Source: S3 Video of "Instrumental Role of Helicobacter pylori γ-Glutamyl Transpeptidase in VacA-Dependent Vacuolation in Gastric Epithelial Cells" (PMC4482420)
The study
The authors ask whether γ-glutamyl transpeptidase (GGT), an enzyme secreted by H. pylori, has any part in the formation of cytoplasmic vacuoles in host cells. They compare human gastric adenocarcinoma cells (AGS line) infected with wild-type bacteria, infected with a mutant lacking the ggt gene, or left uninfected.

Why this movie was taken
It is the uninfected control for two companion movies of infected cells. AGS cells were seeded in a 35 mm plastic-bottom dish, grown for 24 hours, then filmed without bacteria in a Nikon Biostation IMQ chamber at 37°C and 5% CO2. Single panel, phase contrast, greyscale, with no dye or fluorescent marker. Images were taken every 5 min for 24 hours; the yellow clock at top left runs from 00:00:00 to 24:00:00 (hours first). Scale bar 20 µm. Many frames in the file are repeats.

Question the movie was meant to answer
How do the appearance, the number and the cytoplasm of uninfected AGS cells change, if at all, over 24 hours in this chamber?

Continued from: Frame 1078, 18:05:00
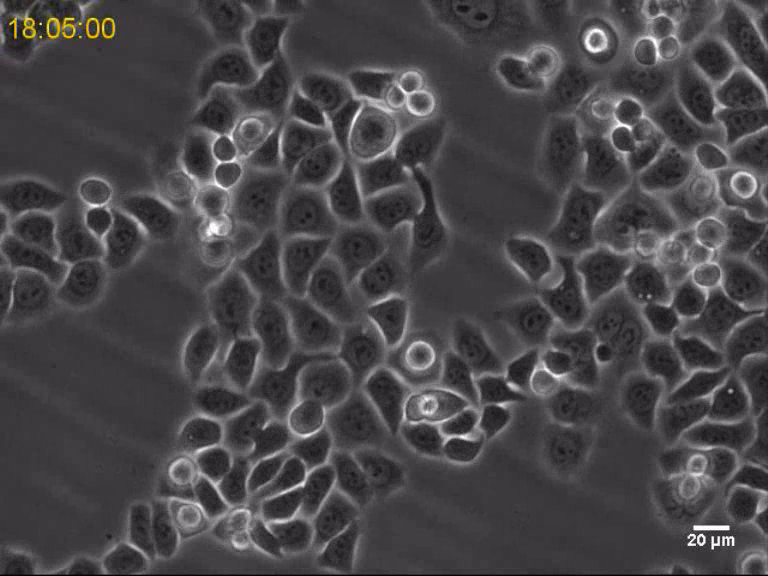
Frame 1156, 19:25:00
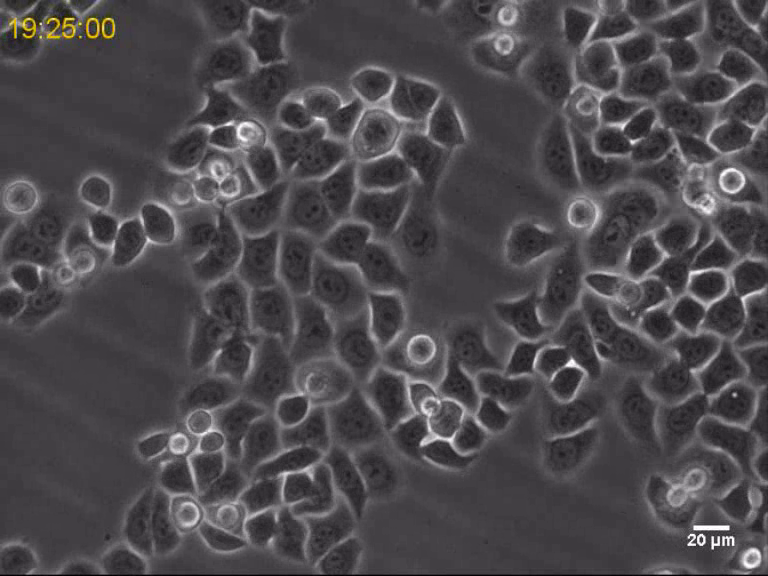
The dividing cells are now mostly re-spreading and packing the right-hand group into a sheet. Its clustered small spheres flatten through about 18:45 and become tightly apposed polygonal cells by 19:25, confirming viable daughters. The three-way division also appears productive: all three lobes are flat cells among their neighbours by 18:45, although ploidy and later survival cannot be judged. Their large neighbour remains angular rather than spherical, so it has not entered mitosis.

Cell cycling continues. Beside the very broad right-hand cell, an elongated cell becomes oval at 18:55, contracts at 19:10 and is spherical by 19:25, probably in mitosis; the broad cell's margin remodels as contact loosens.

A ring on the central island's left side shows how late a daughter can recover: one of a pair born at about 12:10, she is still round at 19:10 and flat by 19:20, seven hours after division. This makes other persistent spheres harder to call dead. Two pale spheres farther right become a lobed, refractile mass, and the left-margin mass is now part of a cluster of small spheres; either could hold dying cells or late daughters. The sphere from the abnormal cleavage stays round after four hours. Isolated rings persist, but widespread vacuolation remains absent.

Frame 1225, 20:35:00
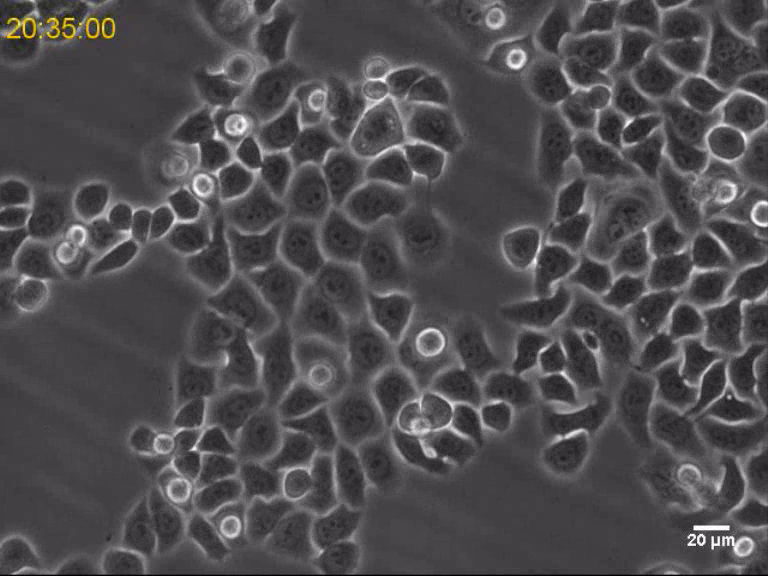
The population is still dividing, and the elongated cell beside the very broad right-hand cell was indeed in mitosis: the sphere splits by 19:50, and both daughters are flat by 20:35. In the left chain, two neighbours round by 19:35 and become small paired cells by 20:00, while a cell at the central island's top rounds by 19:50 and is two small spheres by 20:35. Its large neighbour changes shape without rounding, perhaps as contacts shift.

The left-margin cluster was mixed: dark, polygonal cells emerge by 20:35, so some daughters were viable, but two bright rings and a pale, rounded body remain on or in flat cells; they may be late daughters, engulfed cells or dead. Near the top, an oval cell blebs vigorously at 19:35 and becomes two spheres; one apparently flattens, while a ring remains.

The sphere left by the abnormal cleavage stays round on its flat partner after five hours. A pale compartment surrounds a ring in the lower-right cluster, where four small spheres were born at about 15:35, so a daughter caught among her neighbours is likelier than a local vacuole. Widespread vacuolation remains absent.

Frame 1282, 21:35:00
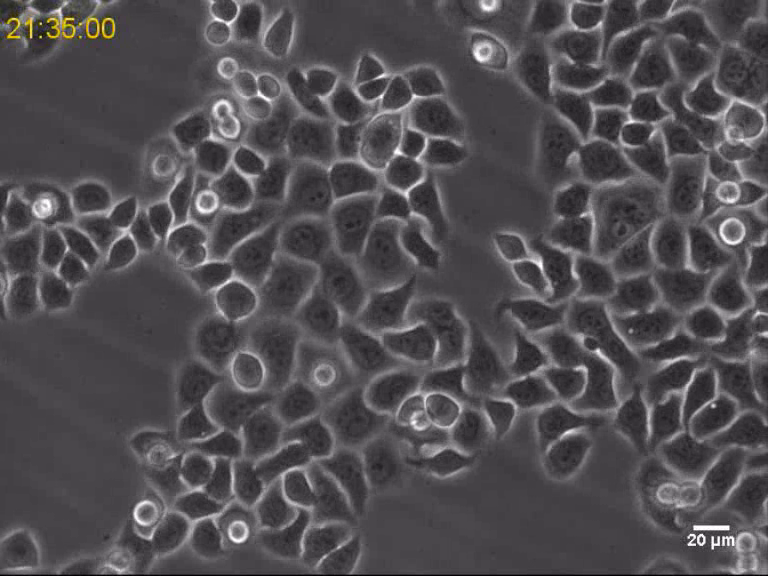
The most informative cell is the long-rounded one at the central island's right edge, which proves viable. It is still spherical at 20:50, dims by 21:00 and is flattening at 21:05. By 21:20 it is a second flat cell, separated by a sharp border from the flat cell it had been lying on. Two cells therefore exist where one sphere cleaved abnormally at 15:20. The likeliest reading is a daughter that took almost six hours longer than her sister to re-attach, rather than a cell that failed to divide; its chromosome content cannot be judged.

Normal mitosis and re-spreading are far quicker. Higher on that edge, a very flat cell draws in at 20:45, is spherical at 20:55 and split at 21:05; its daughters are irregular, flat cells by 21:35. The cell beside the gap facing the right-hand group also rounds by 20:45, splits by 21:05 and leaves two spread, touching daughters.

The large angular cell at the island's top becomes oval and thick-edged from 21:15, perhaps finally approaching mitosis. A nearby ring becomes a two-lobed refractile body, which could be dying, engulfed or slowly dividing. Widespread vacuolation remains absent.

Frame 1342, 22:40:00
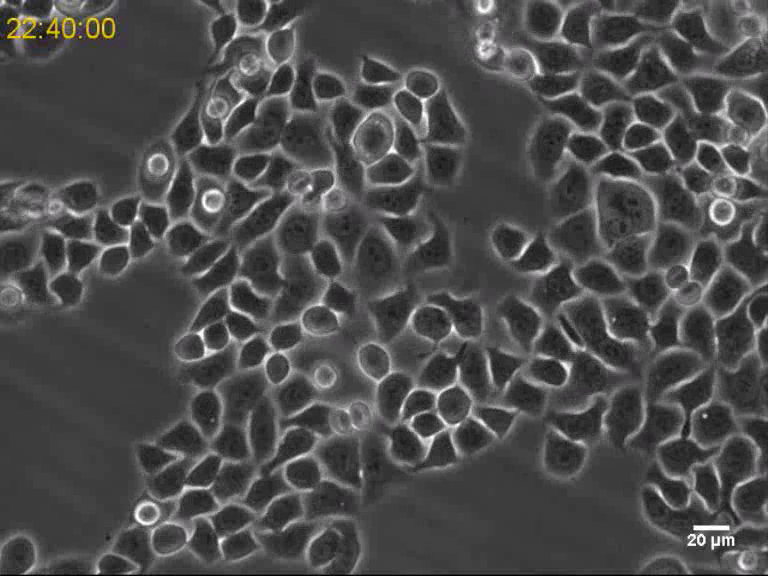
The central island is in a burst of mitosis, so crowding has not visibly stopped the cell cycle. Along its left side, one rounded cell splits by 21:45 and the cell above it by 21:55. Their neighbour rounds by 21:55 and is paired by 22:15, and a fourth cell elongates, rounds by 22:15 and splits by 22:30. An interior cell goes from contracted at 22:05 to darkening daughters at 22:40, while two more cells are rounded then. Chance or shared ancestry could explain the clustering.

In the lower-right cluster, tightly packed polygonal cells replace the rings by 22:30, so the ring there was a rounded daughter and not a vacuole. The ring pair at the right-hand group's lower edge likewise gives way to flat cells.

The large oval cell at the top still has not divided, weakening my mitosis suggestion; neighbours may be compressing it. The very broad right-hand cell draws in its margins. A left-chain bright body becomes a grainy mass, either dying or about to re-spread. Isolated rings persist, but widespread vacuolation remains absent.

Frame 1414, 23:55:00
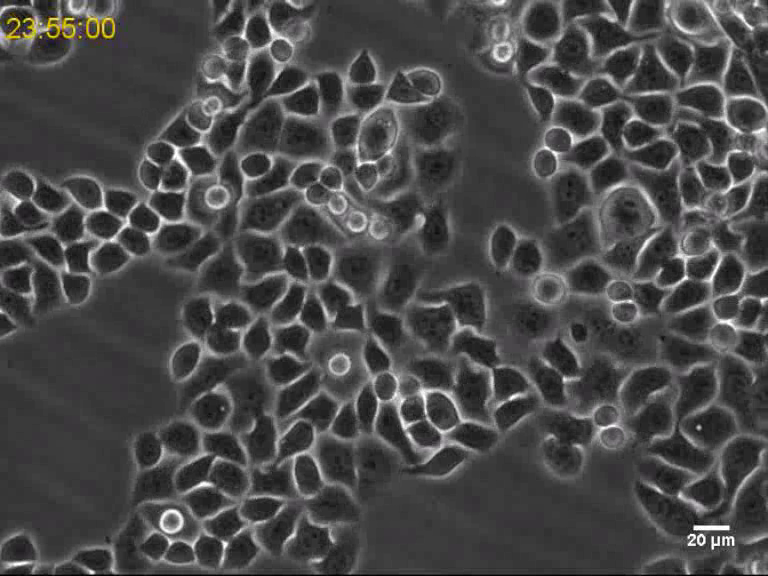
The culture ends its day still proliferating: several cells divide together beside the gap facing the right-hand group. A flat cell there is spherical by 23:40 and paired by 23:55, another at the group's upper margin does the same, and a third, rounded by 23:30, has split by 23:55. Their neighbour is drawing in at 23:30 and spherical at 23:55, probably entering mitosis.

The very broad right-hand cell contracts nearly to a sphere around 23:15 to 23:30, then partly spreads again without splitting, so mitosis is doubtful. The large oval cell still has not divided, but a cell beneath it apparently has.

Polygonal cells replace the left chain's grainy mass by 23:30, so it probably held late-spreading daughters, although detachment is possible. One left-margin ring gives way to small packed cells. Others stay within flat cells, and one of them can be followed back to a daughter born at about 18:20 whose sister spread at once. Cells lying on, or taken into, their neighbours therefore fit better than local vacuoles.

By eye, cell number has roughly tripled, from about 80 to about 235, with no widespread vacuolation: neither these cells nor this chamber produces it alone over 24 hours.

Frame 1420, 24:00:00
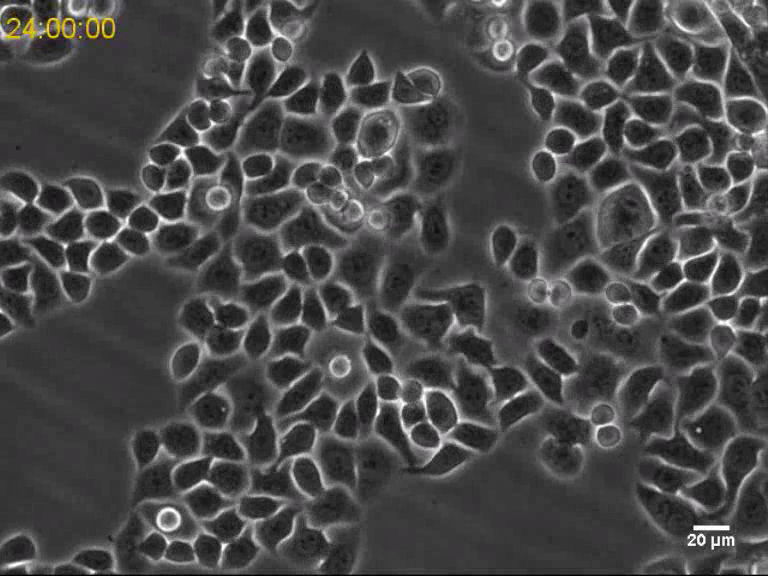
The culture ends the day still dividing: the neighbour beside the gap, spherical five minutes ago, is now two touching daughters, confirming that it was in mitosis. Cleavage fits within one sampling interval, whereas re-spreading is slower. The pair at the right-hand group's upper margin has darkened and begun to flatten, while the pair at its lower edge remains round. At the central island's left margin, a bright ring and its pale partner become two darker, rounded cells, so they were probably daughters settling down.

The large oval cell becomes somewhat rounder without dividing, and the very broad cell stays partly spread; neither fate is resolved. Prominent rings persist inside three flat cells. They have the size of a small rounded cell, and two can be followed back to daughters of earlier divisions, so they are probably unspread or engulfed cells rather than vacuoles, though phase contrast cannot tell whether they lie on top or inside.

Uninfected AGS cells therefore proliferate into crowded sheets with mostly ring-free cytoplasm. In the infected movies, isolated rings alone would be weak evidence for a bacterial effect; widespread vacuolation would exceed this baseline.

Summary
AGS cells grow as loosely cohesive epithelial islands. They spread and migrate on adhesions, release them to round up for mitosis, divide, then rebuild them. From about 80 cells at 00:00, proliferation runs throughout the day, with clear divisions from the first minutes until the last frame. An ordinary cell goes from flat to sphere to two daughters in roughly 20 to 40 minutes (02:35 to 03:15; 17:35 to 17:55). Re-spreading is slower and very uneven: one sister may flatten at once while the other stays round on top of her for one to seven hours. Actomyosin tension probably drives rounding and cleavage. Migration reshapes the islands: a lone cell leaves the right-hand group by 06:20 and joins the central island by 10:25. Division and movement merge the lower, small and central islands into a sheet that approaches the right-hand group by 24:00, with many cells smaller and tightly packed. Several very large cells divide into three lobes. Some refractile bodies may die, but most that can be followed to an outcome prove to be mitotic cells or daughters.

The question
The movie answers this clearly for number and gross appearance, and largely for cytoplasm. By eye, cell number roughly triples, from about 80 to about 235, although migration across the field's edge and hand counting limit precision. The area covered by cells and their halos rises from about 45% to 76%. Cells become more crowded and often smaller but stay attached and keep cycling. Most cytoplasm remains dark and finely granular, without widespread vacuolation. Isolated rings appear throughout, including inside three flat cells at 24:00; those that can be followed begin as rounded daughters, and several later spread into ordinary cells, so they should not be scored as vacuoles. Phase contrast cannot detect very small vacuoles. As a control, it shows that the chamber alone does not cause widespread vacuolation: in both companion infected movies, wild-type and Δggt, many cells hold numerous small bright discs by about 14 to 17 hours, a pattern never seen here. This movie cannot itself test GGT's role.

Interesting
1. Multipolar division: very large cells form three lobes at 14:10 (two neighbours) and 18:00, and probably at 06:30 and 15:20. At 18:45 all three daughters of one are spread. Extra centrosomes in polyploid cells could cause this, as in other tetraploid cells [PMC3208627]. I am fairly sure of the three-lobed shapes, less of the cause. Film labelled tubulin, centrosomes and histone H2B, then track daughter survival.

2. Late daughters that look like vacuoles: a bright ring on a flat cell spreads about six hours after its division (02:35 to 08:30), another after seven (12:10 to 19:20), and the sphere left by the abnormal cleavage at 15:20 becomes a second flat cell by 21:20. Others never spread by 24:00. They may simply lie on a sister, or be taken in: in some cancer lines, daughters enter neighbours during or just after mitosis, and most then die [PMC5505699]. I am confident of the origin and re-spreading, not of engulfment. Mix two differently labelled AGS populations, add a death dye, and image in three dimensions.

3. An inherited restless surface: a right-hand cell ruffles or blebs in bouts from 03:05, divides at 12:25, and its daughters regrow the same knobbly skirt by 13:15, then lose it by 17:20. I am confident of the sequence, not of the mechanism. LifeAct with a membrane marker would separate blebs from ruffles.

